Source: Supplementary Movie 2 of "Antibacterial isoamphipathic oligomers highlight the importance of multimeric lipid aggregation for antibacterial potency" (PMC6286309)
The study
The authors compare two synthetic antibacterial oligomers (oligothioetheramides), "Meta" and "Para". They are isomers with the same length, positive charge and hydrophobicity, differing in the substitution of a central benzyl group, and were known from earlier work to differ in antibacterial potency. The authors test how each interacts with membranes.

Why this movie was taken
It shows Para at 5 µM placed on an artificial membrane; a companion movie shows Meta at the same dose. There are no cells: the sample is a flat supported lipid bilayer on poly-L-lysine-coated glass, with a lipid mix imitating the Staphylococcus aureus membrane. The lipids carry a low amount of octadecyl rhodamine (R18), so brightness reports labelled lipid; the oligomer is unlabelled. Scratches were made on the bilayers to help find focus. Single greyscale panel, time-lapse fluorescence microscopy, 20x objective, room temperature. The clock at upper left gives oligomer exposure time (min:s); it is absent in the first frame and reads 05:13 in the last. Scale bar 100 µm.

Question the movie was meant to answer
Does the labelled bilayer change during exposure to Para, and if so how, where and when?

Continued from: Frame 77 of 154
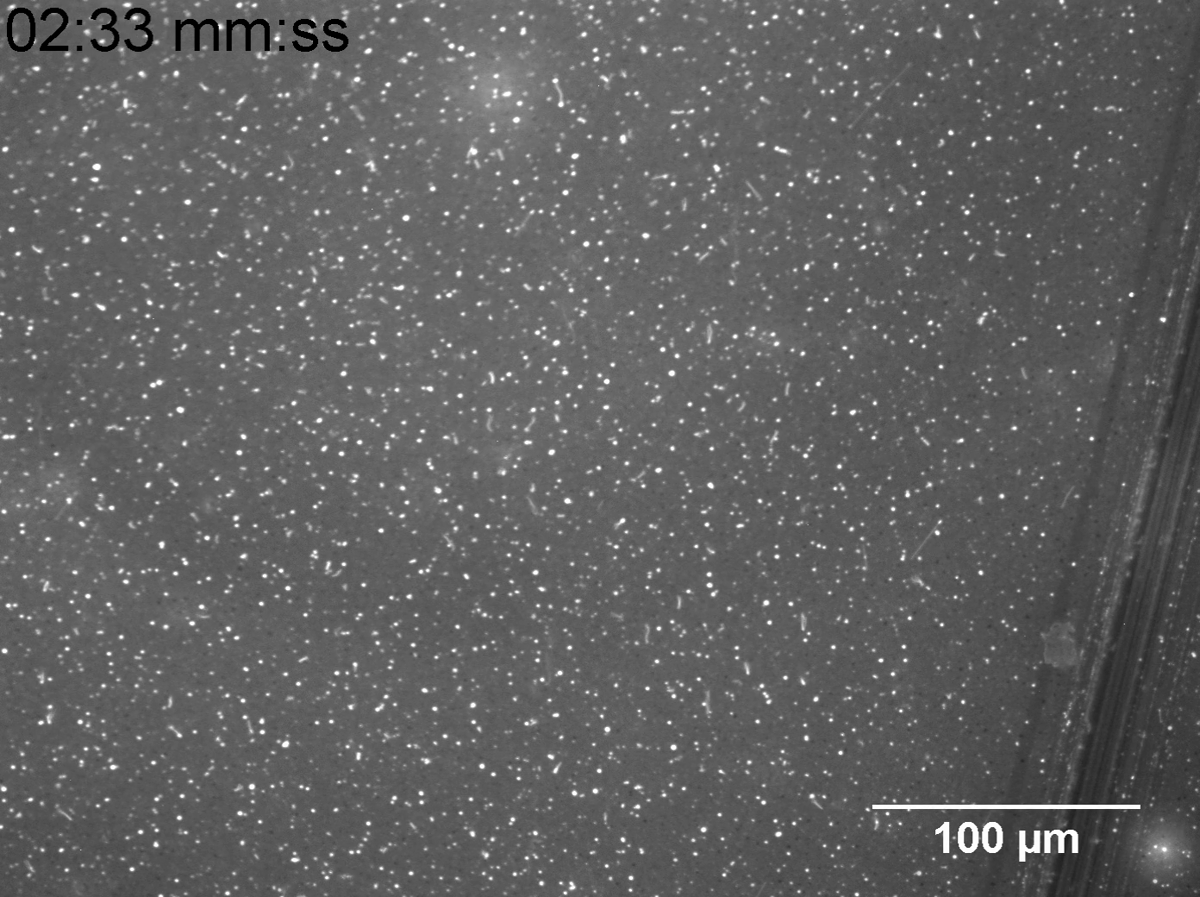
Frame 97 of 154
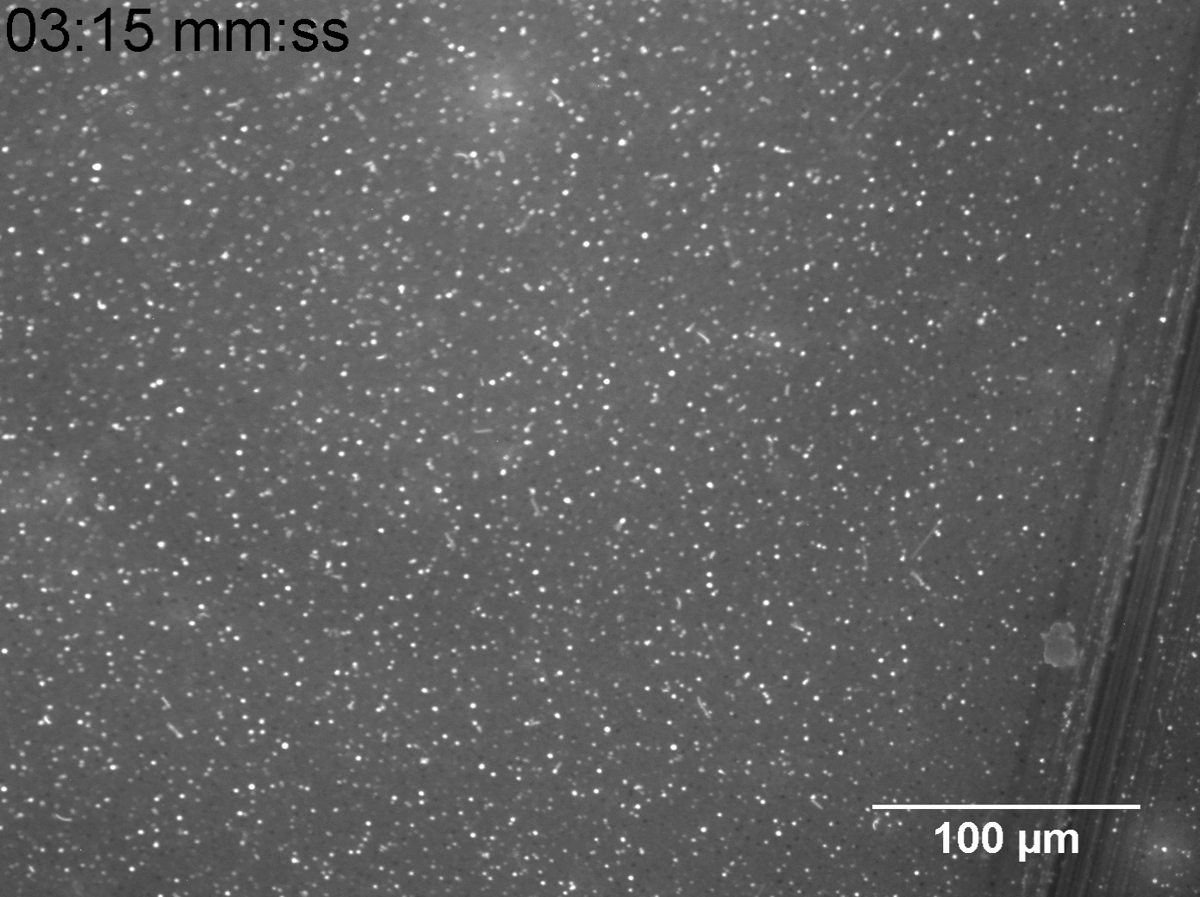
The membrane continues its slow compaction: over 42 seconds tubules become scarcer and many of the weaker protrusions dim, while the brightest puncta mostly keep their sites. Some tubes have probably retracted or rounded up, and some R18-labelled lipid may be draining back into the sheet. Bleaching or small focus changes could add to the dimming, so it does not measure lipid loss. Survivors still bend, including the tubule below the straight thread, and near the large lipid mass short, curved tubes remain, so compaction is incomplete.

Beyond the scratch, the halo fades gradually throughout and leaves its bright core, as expected if released R18 disperses through fluid membrane. The large lipid mass also dims. The rounded patch gains a brighter rim and a sharper, lobed outline with little growth, which favours a discrete vesicle or folded membrane patch over steadily spreading lipid. Tiny dark specks persist without clear enlargement, and the scratch tracks stay mostly filled, so Para is remodelling the bilayer here without visibly stripping it from the glass.

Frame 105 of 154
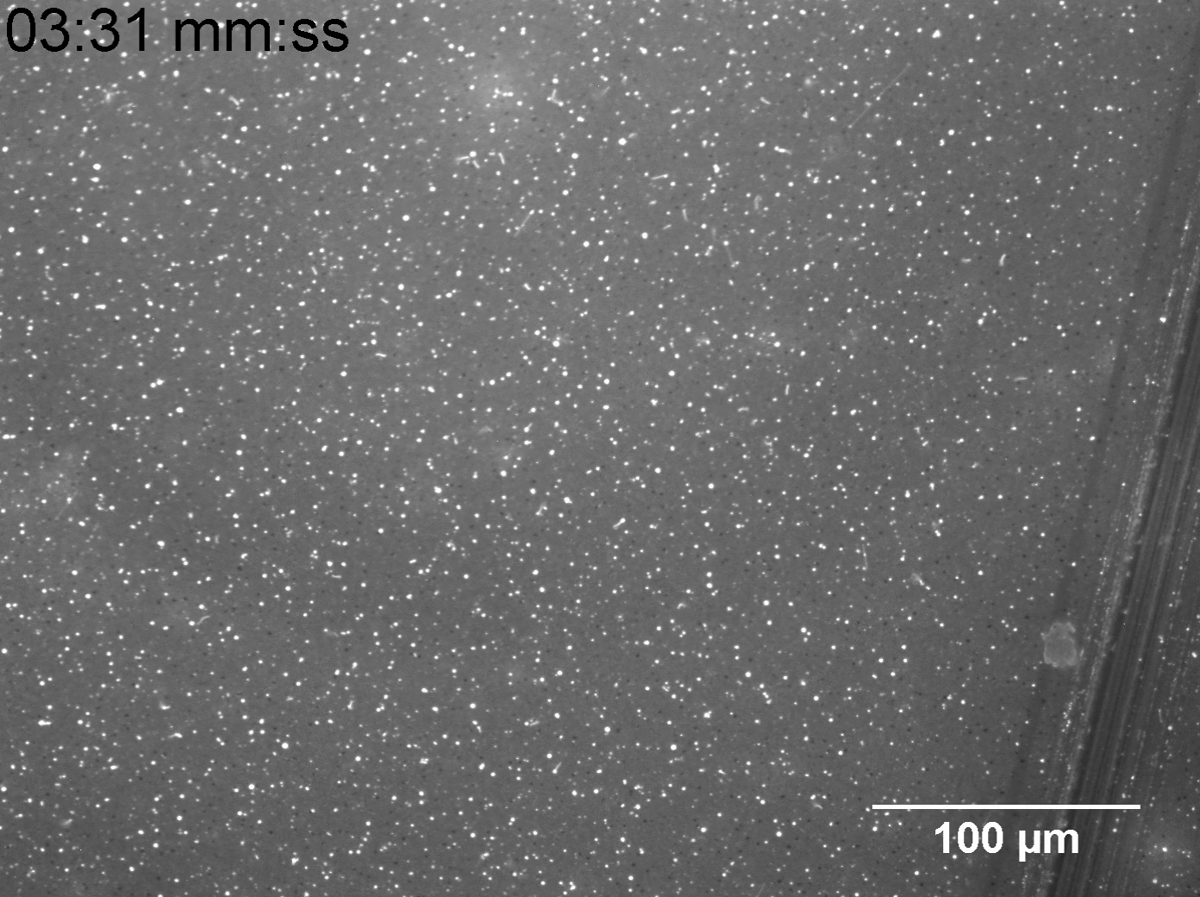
The bilayer's slow remodelling continues, but its sudden crispness at 03:31 is not a new response to Para. Between 03:29 and 03:31 puncta, specks and scratch debris all sharpen together without moving, as expected if the focus shifted closer to the sheet. The many fine puncta that appear were therefore probably already there, and part of the dimming I noted at 03:15 was probably defocus.

The sharper view strengthens the case for the dark specks being real small holes or thinned spots: they are scattered between protrusions across the sheet. Their greater number and contrast cannot be read as growth.

The straight thread near the scratch, about 18 µm long, lets go at one end at about 03:17. It shortens toward the end that still holds within a few seconds and is a small cluster of puncta by 03:23, before the focus change. The tube was therefore pinned at both ends and under tension, as a fluid membrane tube should be, and its lipid recoiled into a compact body. This is the clearest single case here of a tubule turning into a punctum. Other tubules still flex. The lobed patch and the filled tracks are much the same, so Para is not visibly stripping large areas of membrane.

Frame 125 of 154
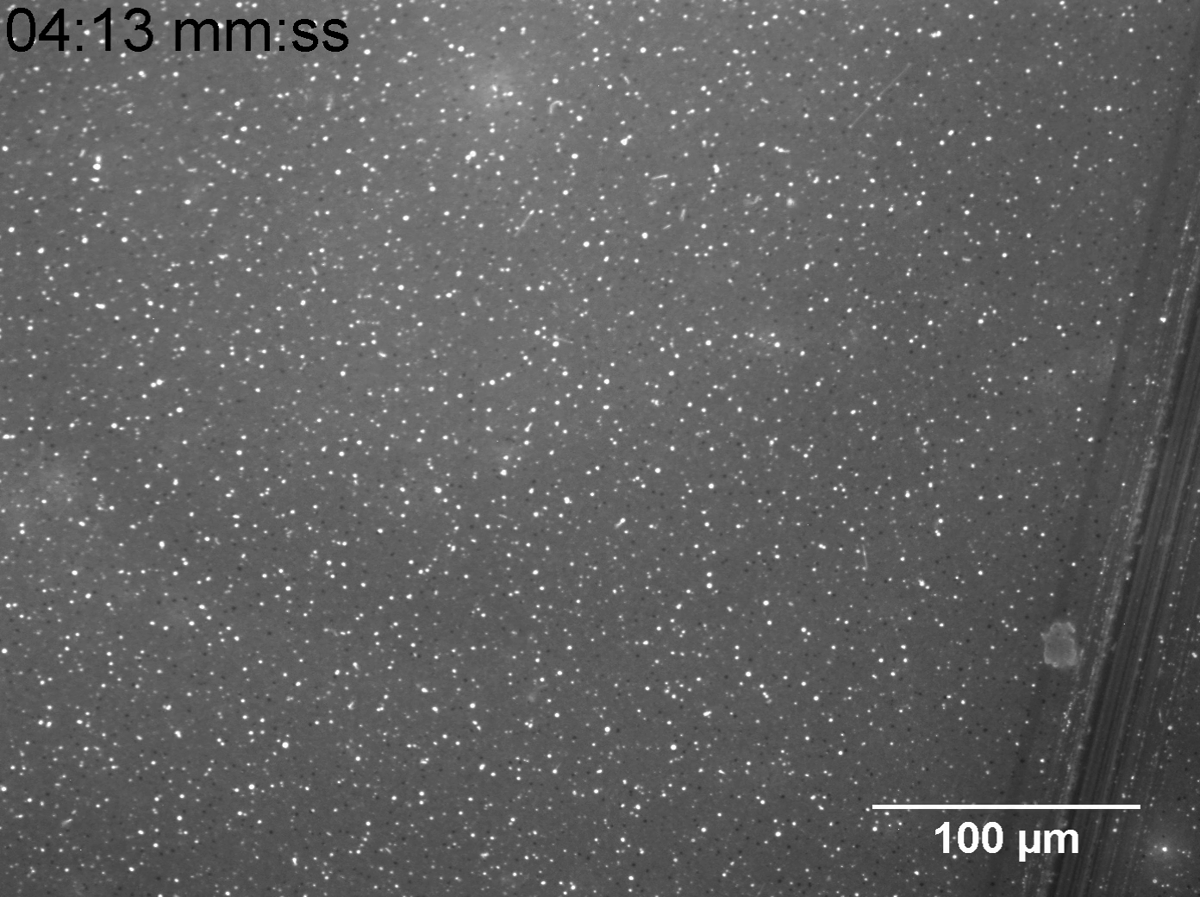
The membrane is settling into a compacted state. Over 42 seconds short, curved tubules are lost, notably around the large lipid mass and in the open sheet toward the scratch, while most bright puncta keep their sites. The sheet stays in reasonable focus, so these tubes have probably retracted or rounded up. A few rods persist, and a faint line about 30 µm long between the large mass and the scratch does not move, so it may be a pinned tube or a fine mark in the sheet.

One hazy lipid body drifts about 20 µm and arrives beside a fixed pair of puncta far from the scratch, looking more compact there. It may be a detached vesicle or clump being captured, so not all protruded lipid is anchored.

The dark specks persist at similar size without visibly merging. They fit small, stable holes or thinned spots, but Para is not driving them into spreading gaps. The lobed patch keeps its outline with a somewhat brighter rim, and the scratch tracks stay mostly filled.

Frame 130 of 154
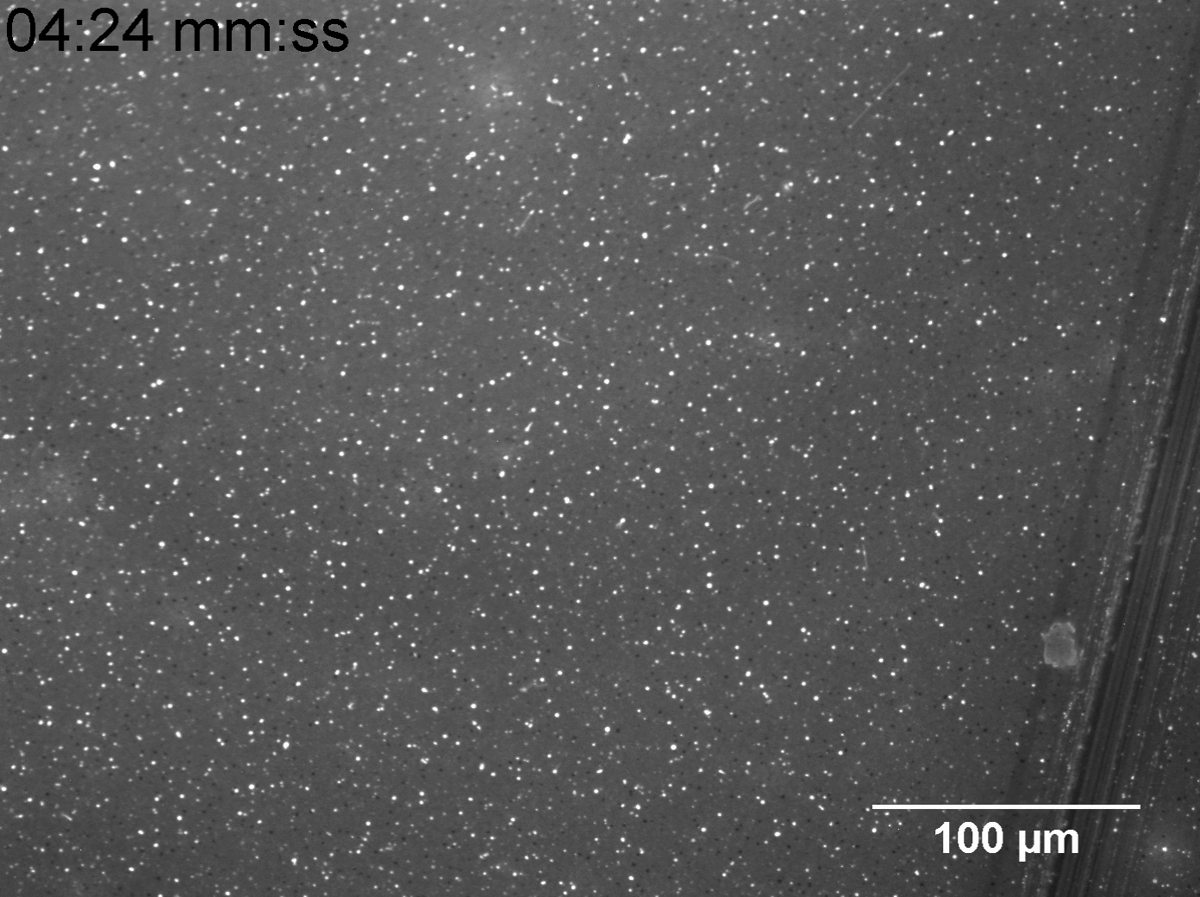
The membrane stays in its compacted state over these 11 seconds, and the few remaining tubules mainly change shape. Beside the large lipid mass, a hooked tubule unbends into a wavy thread and then partly drops from view. In the open sheet toward the scratch, a faint tube becomes clearer as a narrow, looped thread by 04:18 and then opens into a gentler curve. It probably tilted into focus rather than being newly drawn out. These tubes are therefore still fluid and flexible, and Para's compaction has slowed but is unfinished.

Far from the scratch, the lipid body that had reached the fixed puncta slips round them by 04:15 and then edges a few micrometres away. It was probably held only loosely, if at all, and shows no fusion or spreading halo, so this lipid is free of the sheet rather than part of a bud.

Most puncta keep their sites, and the dark specks do not visibly enlarge or merge, so small gaps or thinned spots, if that is what they are, remain stable.

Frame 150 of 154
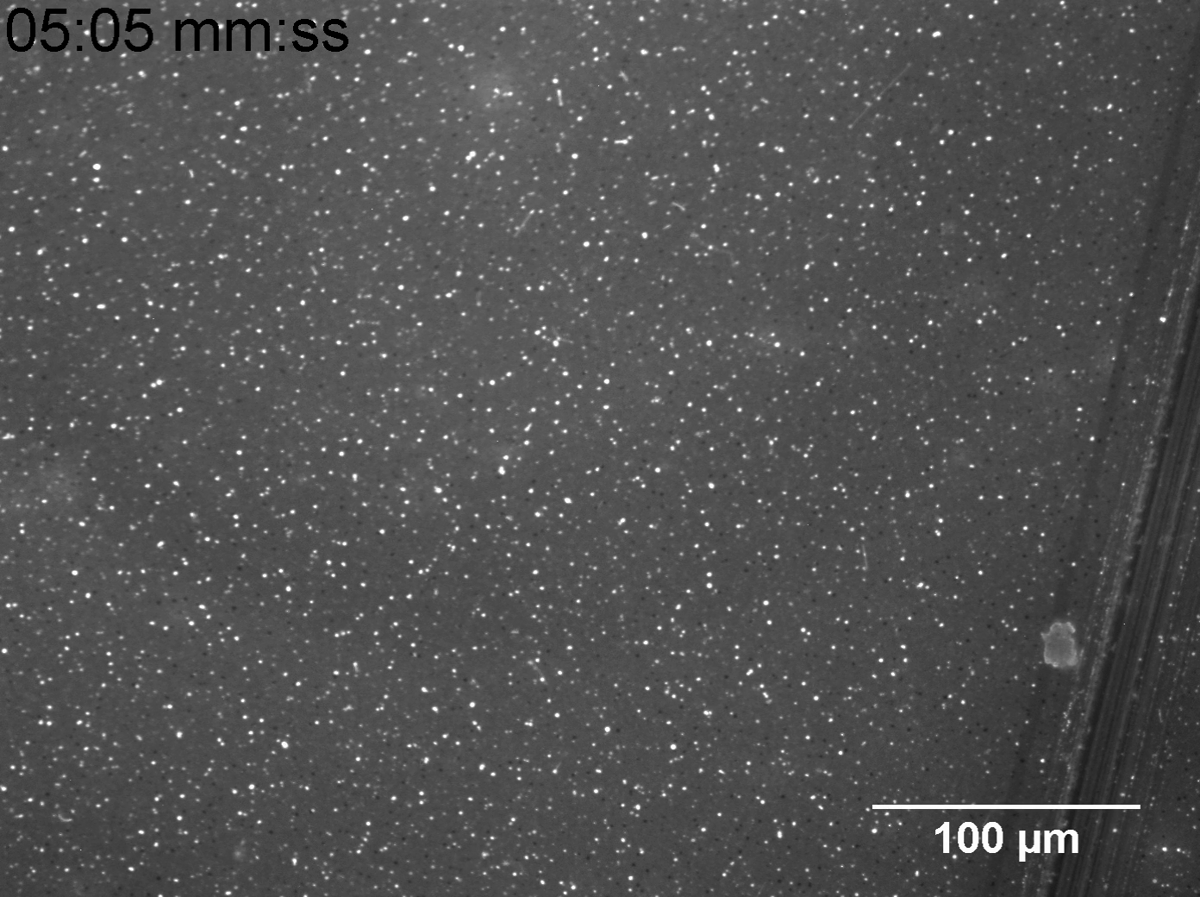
The membrane has almost reached a steady state: over 41 seconds most bright puncta keep their sites and brightness, and the few surviving tubules mainly change shape. The hooked tubule beside the large lipid mass now stands as a short, straight thread. In the open sheet toward the scratch, the thread that had been looped swings out from the same base and can be followed for about 20 µm, so a long tube has survived compaction. With gains and losses roughly balanced, Para's compaction has probably nearly run its course, leaving buds or clumps still joined to the bilayer.

Far from the scratch, the loose lipid body keeps wandering, about 15 µm back the way it came. A second, hazier body drifts up to it at about 04:53, and both are gone by 04:59 without a spreading halo, so they probably left the focal plane unfused. Beyond the scratch, the remaining halo fades as its label disperses.

The dark specks neither widen nor merge. The lobed patch keeps its outline but brightens strongly against the sheet, most of all along its rim, so lipid is probably still collecting there, perhaps as stacked or folded membrane. The scratch tracks stay mostly filled, and Para has remodelled the sheet here without visibly stripping it.

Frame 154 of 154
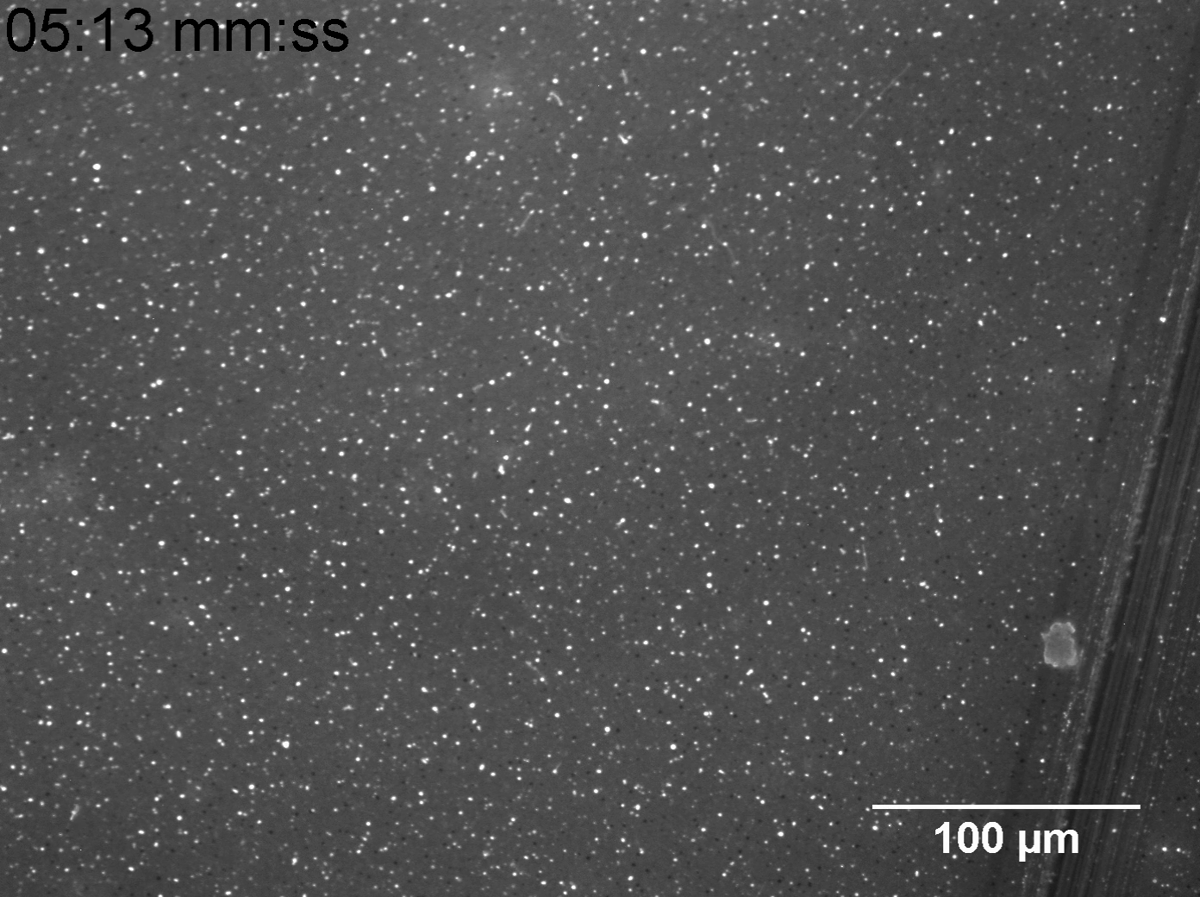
The membrane ends in its near-steady, compacted state: over these eight seconds most puncta keep their sites, and the few surviving tubules only flex. The short thread beside the large lipid mass bends into a wavy form. In the open sheet, the long faint thread unbends from a curl into a wave about 20 µm long, rooted at the same base. These tubes are still soft, tethered lipid cylinders after five minutes of Para. The dark specks and filled scratch tracks do not change, while the lobed patch stays the brightest broad lipid deposit.

Overall, Para acted within seconds across the whole sheet, raising tubules that multiplied and lengthened until about 01:00, then largely gave way to compact buds or clumps over the following minutes. Para probably first expanded the exposed leaflet, and later crossing or lipid clustering relaxed or collapsed the tubes. Meanwhile lipid spread over most of the scratched glass. The specks deepened gradually from about 01:30 and may be small gaps, but no large area of bilayer was visibly stripped.

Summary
The R18-labelled bilayer, a protein-free imitation of the *S. aureus* membrane, is continuous and stable until Para arrives at 00:00. By about 00:04 it raises many puncta and short threads across the field. These extend into flexible, probably fluid tubules, which multiply and lengthen until about 01:00, the longest reaching about 15–20 µm. Para probably binds the anionic headgroups and expands the exposed leaflet, while the glass holds the other leaflet, so spare area escapes as tubes. Other short antibacterial peptides, the temporins, also draw tubules from supported bilayers [PMC8537239]. After about 01:10 threads dwindle while round puncta rise to about 15 per 1,000 µm² by 01:40. Slower loss continues until the membrane is nearly steady by about 05:00. Para crossing between leaflets, or lipid clustering, could cause this.

At the scratch, lipid creeps over the exposed glass: both tracks go from nearly black at 00:04 to more than half as bright as the adjacent sheet by 01:53, then change slowly. Bright lipid bodies flash and spread as widening halos, probably fusing and releasing R18. Tiny dark specks deepen from about 01:30, but no large area is stripped.

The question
The bilayer clearly changes. Remodelling starts across the field within about four seconds (frame 6), tubules grow through 01:00 (frames 15 to 33), and compact puncta dominate by 01:32 (frame 48), persisting to 05:13 (frame 154). The scratch tracks begin to fill by 01:00 and are mostly covered by 01:53 (frames 33 to 58).

The movie answers whether, where and roughly when clearly, but how only partly. Tubules are inferred from flexing threads, and mechanism is not shown. Display rescaling prevents measuring lipid loss. The companion movie of Para on a Texas Red-labelled bilayer shows the same order of events, so R18 is not their cause; the Meta movie shows larger, sparser structures that stay threadlike for longer. Neither is an untreated control.

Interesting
Tubules are transient, giving way to fixed puncta. One straight tube about 18 µm long let go at one end at 03:17 and recoiled into a compact body within seconds, so at least some puncta are retracted tubes under tension. The protrusions may relax as Para equilibrates across the bilayer, or bound Para may clump lipid. I am confident of the sequence, not the cause. Washing out Para at 00:40, and imaging labelled Para with confocal z-stacks, could separate these.

Dark specks about 1.3 µm across, near the resolution limit, scatter between puncta. They deepen gradually before the focus sharpens at 03:31 (frame 105), then persist without merging. They may be holes or thinned spots where lipid was drawn away. I am fairly confident they are real and form during exposure, but not that they are holes. Atomic force microscopy, or a dye that binds bare glass, would test this.

Stripped tracks fill during exposure, as they also do in both companion movies, and a lobed patch on the fainter track brightens from about 01:45 to the end without growing. Para may expand the sheet and help lipid adhere to glass, while the patch may be stacked or folded bilayer still collecting lipid. The largest halo widens at about 0.6 µm²/s, so labelled lipid stays mobile. I am confident of spreading, less so of the patch or of Para as the cause. Scratched bilayers given buffer alone, with bleaching recovery in both places, would test spreading and connection to the sheet.

